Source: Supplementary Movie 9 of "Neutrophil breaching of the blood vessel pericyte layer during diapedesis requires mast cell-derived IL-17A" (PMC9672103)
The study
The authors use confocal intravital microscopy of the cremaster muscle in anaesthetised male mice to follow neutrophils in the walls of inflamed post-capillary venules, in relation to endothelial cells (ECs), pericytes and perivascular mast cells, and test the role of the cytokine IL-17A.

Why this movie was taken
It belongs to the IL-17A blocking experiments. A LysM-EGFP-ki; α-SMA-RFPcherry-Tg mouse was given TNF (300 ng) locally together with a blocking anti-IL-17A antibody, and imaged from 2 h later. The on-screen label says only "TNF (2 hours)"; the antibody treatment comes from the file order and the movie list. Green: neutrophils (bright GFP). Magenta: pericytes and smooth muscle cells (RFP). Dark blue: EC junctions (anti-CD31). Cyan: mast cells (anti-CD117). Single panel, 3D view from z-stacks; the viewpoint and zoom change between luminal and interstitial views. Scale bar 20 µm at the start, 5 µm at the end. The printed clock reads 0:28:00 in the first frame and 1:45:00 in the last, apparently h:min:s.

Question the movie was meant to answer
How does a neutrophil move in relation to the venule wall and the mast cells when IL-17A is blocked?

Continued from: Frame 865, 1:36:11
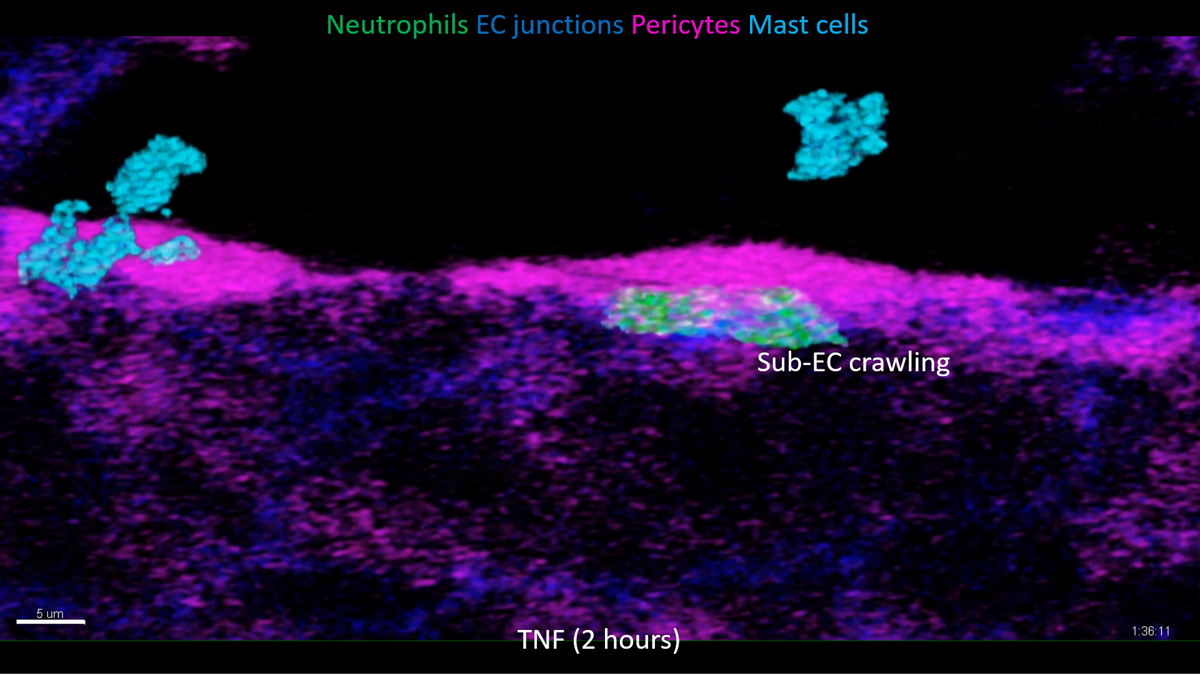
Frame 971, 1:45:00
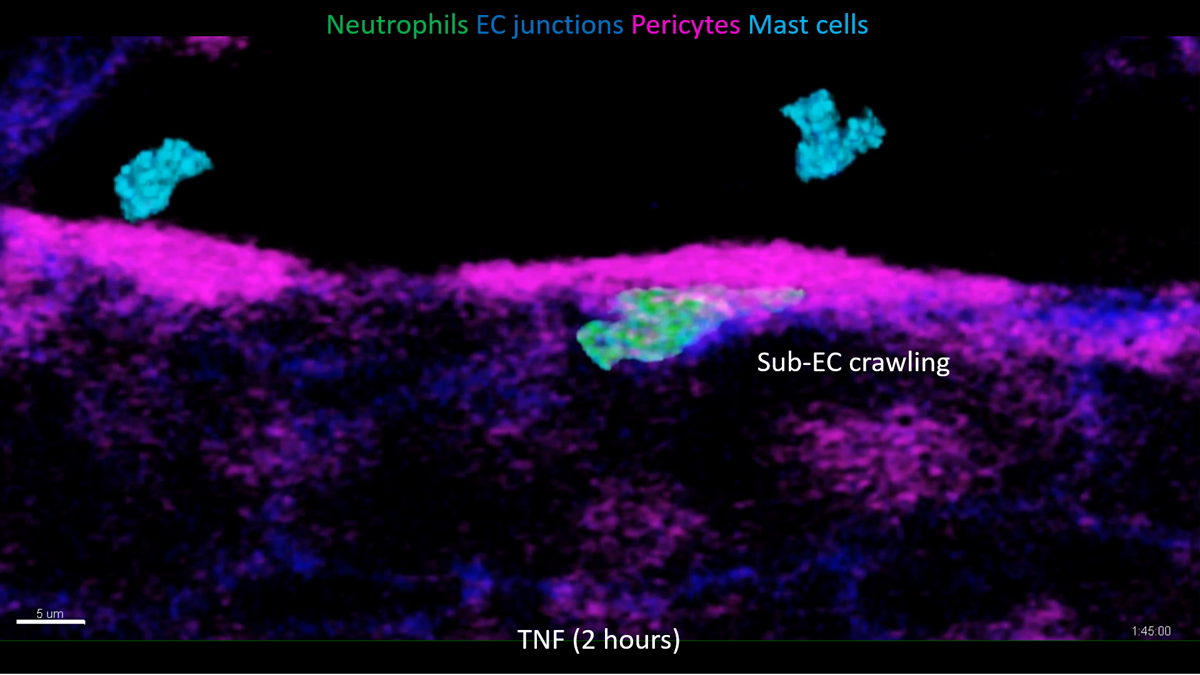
The neutrophil ends the recording still beneath the same pericyte. The second EGFP-rich lobe toward the CD31-rich stretch is already gone at 1:37:13, about a minute after it appeared, and a compact body of about 7–9 µm is left in the old position at 1:39:48. So fast a loss suits a luminal neutrophil moving off better than a cell retracting its own front. The foot-side end then reaches out near 1:42:30, the body rounds by about 1:43:30, and by 1:45 a blunt lobe points lumenward and toward the mast cell side. A luminal neutrophil lies close to that side at about 1:44:30 in the uncropped recording (Supplementary Movie 8), so this lobe may not belong to the cell either. The thin pale strip the other way keeps its old place and is probably wall signal.

The lower part of the branch mast cell's CD117 vanishes in the last stack, which appears under an unchanged clock of 1:45:00. The same part faded and returned at about 1:41, so this does not show degranulation.

More than an hour after apparent entry, no EGFP from this cell has passed the α-SMA layer. With IL-17A blocked, it entered the wall and then hardly travelled, consistent with IL-17A supporting movement along or through the pericyte layer, but proof needs controls and many cells.

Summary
TNF-inflamed venules recruit neutrophils, which cross the endothelium, crawl beneath it along pericytes and, in other work, exit through gaps in the pericyte sheath. At 0:28, with IL-17A blocked, many neutrophils occupy the venule and a branch, few lie in the surrounding tissue, and mast cells border the wall. One neutrophil farther along already has a small part outside the sheath, at a site the authors mark as pericyte passage in an uncropped recording of the same venule (Supplementary Movie 8).

The movie then isolates one neutrophil. From 0:28 to about 0:36 it goes from hanging into the lumen, to a foot beneath the pericyte with a trailing tail, to a compact cell at the wall (labelled TEM). The flat 12–13 µm outlines at 0:33 and 0:38 have straight cut edges and probably include part of a luminal neighbour. Everything shown from about 0:38 to 0:38:57 is one stack being turned.

From about 0:39 to 1:45 (labelled sub-EC crawling) its compact body returns to within a few micrometres of the same place under one pericyte. Long outlines, up to about 20 µm at 1:25–1:27 and 18 µm at 1:36, last only a minute or two and coincide with luminal neutrophils against the same wall. No EGFP from this cell passes the sheath.

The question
Answered for this one cell. With IL-17A blocked, the neutrophil crosses the endothelium, probably by about 0:41, then stays beneath one pericyte for over an hour, neither exiting nor travelling far. In Supplementary Movie 3, without the antibody, a neutrophil travels about 25 µm beneath the endothelium in 7 minutes and is through the pericytes 2 minutes later.

It does not approach either mast cell. The foot of the mast cell at the branch stays over 10 µm away until its label fades, while the other mast cell's tip lies just a few micrometres off, across the covering pericyte, from the start. Being near a mast cell was therefore not enough for exit.

Endothelial crossing is fairly secure: in the uncropped recording an EGFP patch overlaid by CD31 persists under the pericyte while luminal neutrophils come and go beneath it. The cause of the delay is not shown. The antibody does not stop all traffic here, since the authors mark six entry and four exit sites in this same field by 1:45.

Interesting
1. The neutrophil goes nowhere although its outline keeps changing. It may lack a guidance cue rather than motility; blocking CXCL1 also leaves subendothelial neutrophils stationary (PMC6303217), so reduced pericyte chemokine is one possible link. Confident about poor net travel, unsure how much shape change is its own, because neighbours entered the display. Test by tracking many singly labelled cells with control antibody, and by measuring CXCL1 on pericytes.

2. Lobes point lumenward at 0:46, 1:03, 1:16 and 1:45. They could be early reverse migration, which was seen in one cell after 43 stationary minutes with CXCL1 blocked (PMC6303217), a cell lifting the endothelium, a cell spreading around the curved wall, or a luminal neighbour. Low confidence in return. Test with a membrane-labelled endothelium, a luminal dye and longer imaging.

3. Thinner α-SMA stretches flank the pericyte, roughly 10 and 25 µm from the cell body at 1:45, yet it reaches neither, while another neutrophil appears to leave through such a stretch farther along the same wall. Exit may depend on reaching a gap. Moderately confident of the layout, though weak α-SMA may not mean an open gap. Test with a second pericyte marker, basement-membrane labelling and gap measurements with and without IL-17A.

